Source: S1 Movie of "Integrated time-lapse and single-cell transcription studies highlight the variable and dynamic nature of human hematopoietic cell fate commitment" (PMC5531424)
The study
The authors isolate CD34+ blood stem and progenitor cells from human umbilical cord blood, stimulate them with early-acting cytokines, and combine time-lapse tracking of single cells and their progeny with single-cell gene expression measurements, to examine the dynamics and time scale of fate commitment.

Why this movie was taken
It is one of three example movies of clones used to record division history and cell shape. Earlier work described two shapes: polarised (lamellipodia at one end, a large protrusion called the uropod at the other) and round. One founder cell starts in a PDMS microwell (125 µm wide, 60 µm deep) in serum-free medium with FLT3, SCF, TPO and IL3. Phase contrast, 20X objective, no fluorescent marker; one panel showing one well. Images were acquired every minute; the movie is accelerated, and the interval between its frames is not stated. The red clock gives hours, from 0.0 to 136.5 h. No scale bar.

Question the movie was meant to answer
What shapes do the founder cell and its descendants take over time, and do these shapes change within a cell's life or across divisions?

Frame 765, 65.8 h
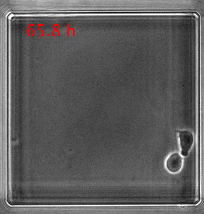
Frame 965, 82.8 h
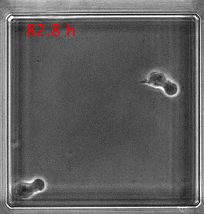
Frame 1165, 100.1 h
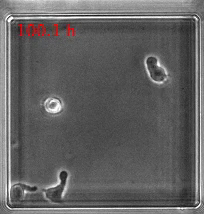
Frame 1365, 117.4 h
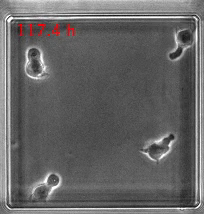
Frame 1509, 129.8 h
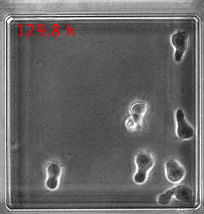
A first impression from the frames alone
Newborn sisters build uropods facing each other, as if the old cleavage site sets the new rear. Seen: mothers lose the uropod and round up before dividing, yet the daughters repolarise with knobs toward each other and fronts apart. This is clear at 66.3, 121.0 and 124.9 h. The first sister to polarise at 65.8 h already points its narrow knob at its still-round sister. Inference: division erases the mother's axis but leaves a new cue at the cleavage furrow or midbody, where contractile actomyosin was concentrated, and this cue becomes the rear. Polarity direction would then be inherited from division geometry and not from the mother's uropod. Alternatives are front repulsion by contact with the sister, or a bridge that simply drags the rear out.

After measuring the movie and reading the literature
Newborn blood stem cells form tails facing sister
In one clone of human blood progenitor cells, all 14 daughters from seven divisions grew their first visible rear knob on the side facing their sister, and one pair appeared to stay knob to knob for over 13 hours, but a second clone did not clearly repeat this.

What could not be tested comes first. There is no marker and no perturbation, so the cause is open; and the other clone with polarising cells, S3, did not clearly repeat the pattern (0 of 2 divisions). The claim is therefore about one clone.

A polarised CD34+ cell crawls with a lamellipodium in front and a bulbous uropod behind. Before dividing it loses that axis and rounds up. Where do the daughters put their new rear?

I followed all seven divisions. Each mother is round just before cleavage. Within about 0.25 to 1 h of the first two-cell frame, a dark knob is visible, and in 14 of 14 daughters it lies on the sister-facing side, mean angle 30 degrees. Treating each pair as one event, chance alignment this good has p = 0.0005. Three of these divisions had suggested the idea; the other four still give 8 of 8 daughters, but four pairs alone are weak (sign test p = 0.06). Points were picked by eye, unblinded, and one angle reaches 84 degrees in a folded pair whose knobs touch. In two divisions a sister clearly has its knob against a still-round sister; a third is out of focus. Swings faster than 15 min would be missed.

Two pairs then stay tip to tip for hours: the first for nearly 4 h, the fifth for over 13 h if its identity holds through crowded frames. Their bodies pivot and fold while the tips stay together. The other pairs part within about an hour, and in most of them touching cannot be told from joining. The first reader's 124.9 h example is the fifth pair, already 2.6 h old.

Ordinary neighbours sit knob to knob in about 1 of 12 cases by eye. An automatic detector that failed its own check gave 6 of 14, so this baseline is soft.

Seen: direction and, in two pairs, lasting attachment. Inferred: that the contact is the old furrow, that a bridge persists, and that either sets the rear. A local cue fits the broad knobs formed while bodies are adjacent (f1069, f1111); anchoring plus crawling fits the lasting attachment. Front repulsion is not excluded.

The paper scores round versus polarised; S5 Fig clone 2 resembles this clone and shows quick re-polarisation but no direction. Figs 3 and 4 and S4 and S6 Figs were not opened as images. The nearest opened work shows a rear-like furrow in Dictyostelium; another links CD133 to both uropod and midbody. What may be new is this orientation in human blood progenitors.

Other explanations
(1) Bridge or adhesion anchors one spot and crawling draws it out into a rear. FOR: tips stay together for hours in pairs 1 and 5. AGAINST: knobs are broad bulbs formed while bodies are still adjacent (f1069, f1111). Not excluded; about 0.4. 
(2) Contact repulsion of the front by the sister. FOR: fronts usually face apart. AGAINST: pair 5 folds with bodies side by side and tips together; ordinary neighbours rarely sit knob to knob by eye. Not excluded for the first direction; about 0.15. 
(3) Uropods are sticky and any pair would join. FOR: one long-separated or non-sister knob-to-knob case (f1273); uropods carry adhesive proteins. AGAINST: about 1 of 12 neighbours against 7 of 7 newborn pairs. May explain persistence, not the first direction; about 0.1. 
(4) Random direction: unlikely in this clone (p=0.0005 at pair level over all seven; sign test p=0.06 on the four divisions that did not suggest the idea). 
(5) Uropod arises elsewhere and swings within minutes: not testable at this sampling.

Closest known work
Nearest opened: PMC11099102, Dictyostelium; Formin B collects at daughter fronts while Formin B and Arp2/3 do not accumulate at the myosin-rich furrow. Same: the furrow is rear-like. Differs: amoeba, no uropod, no orientation count, no lasting join. 
PMC11776279 (opened): review; prominin-1/CD133 concentrates in the uropod of human HSPCs and, in neuroepithelial cells, in the midbody. Same: one marker for both structures. Differs: no link from cleavage site to later uropod in the passages read. 
PMC6562445 (opened): Dictyostelium; cortical flow and traction toward the furrow. Differs: no rear fate followed. 
PMC9519589 (opened): human MEP time-lapse; nothing on this in the passages found. 
PMC6174351: seen in search only. 
From memory, untested: cytokinesis remnants setting the first neurite; mirror-image sister fibroblast tracks. 
Left as new: in one human CD34+ clone, first uropods sister-facing in 14 of 14 daughters, with long tip-to-tip attachment in 2 of 7 pairs. Ten searches found no such report.

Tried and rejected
Two automatic orientation measures failed on frames with an obvious uropod. Shape skewness: 3 neighbour pairs, 0 both facing. Darkest spot: 14 pairs, 6 both facing, mean cosine 0.29, which is less favourable than the by-eye control. Neither is relied on. Frames between the kept ones were not available. S3, at about 1 min per frame, was checked instead, but its daughters hardly polarise and do not clearly repeat the pattern.

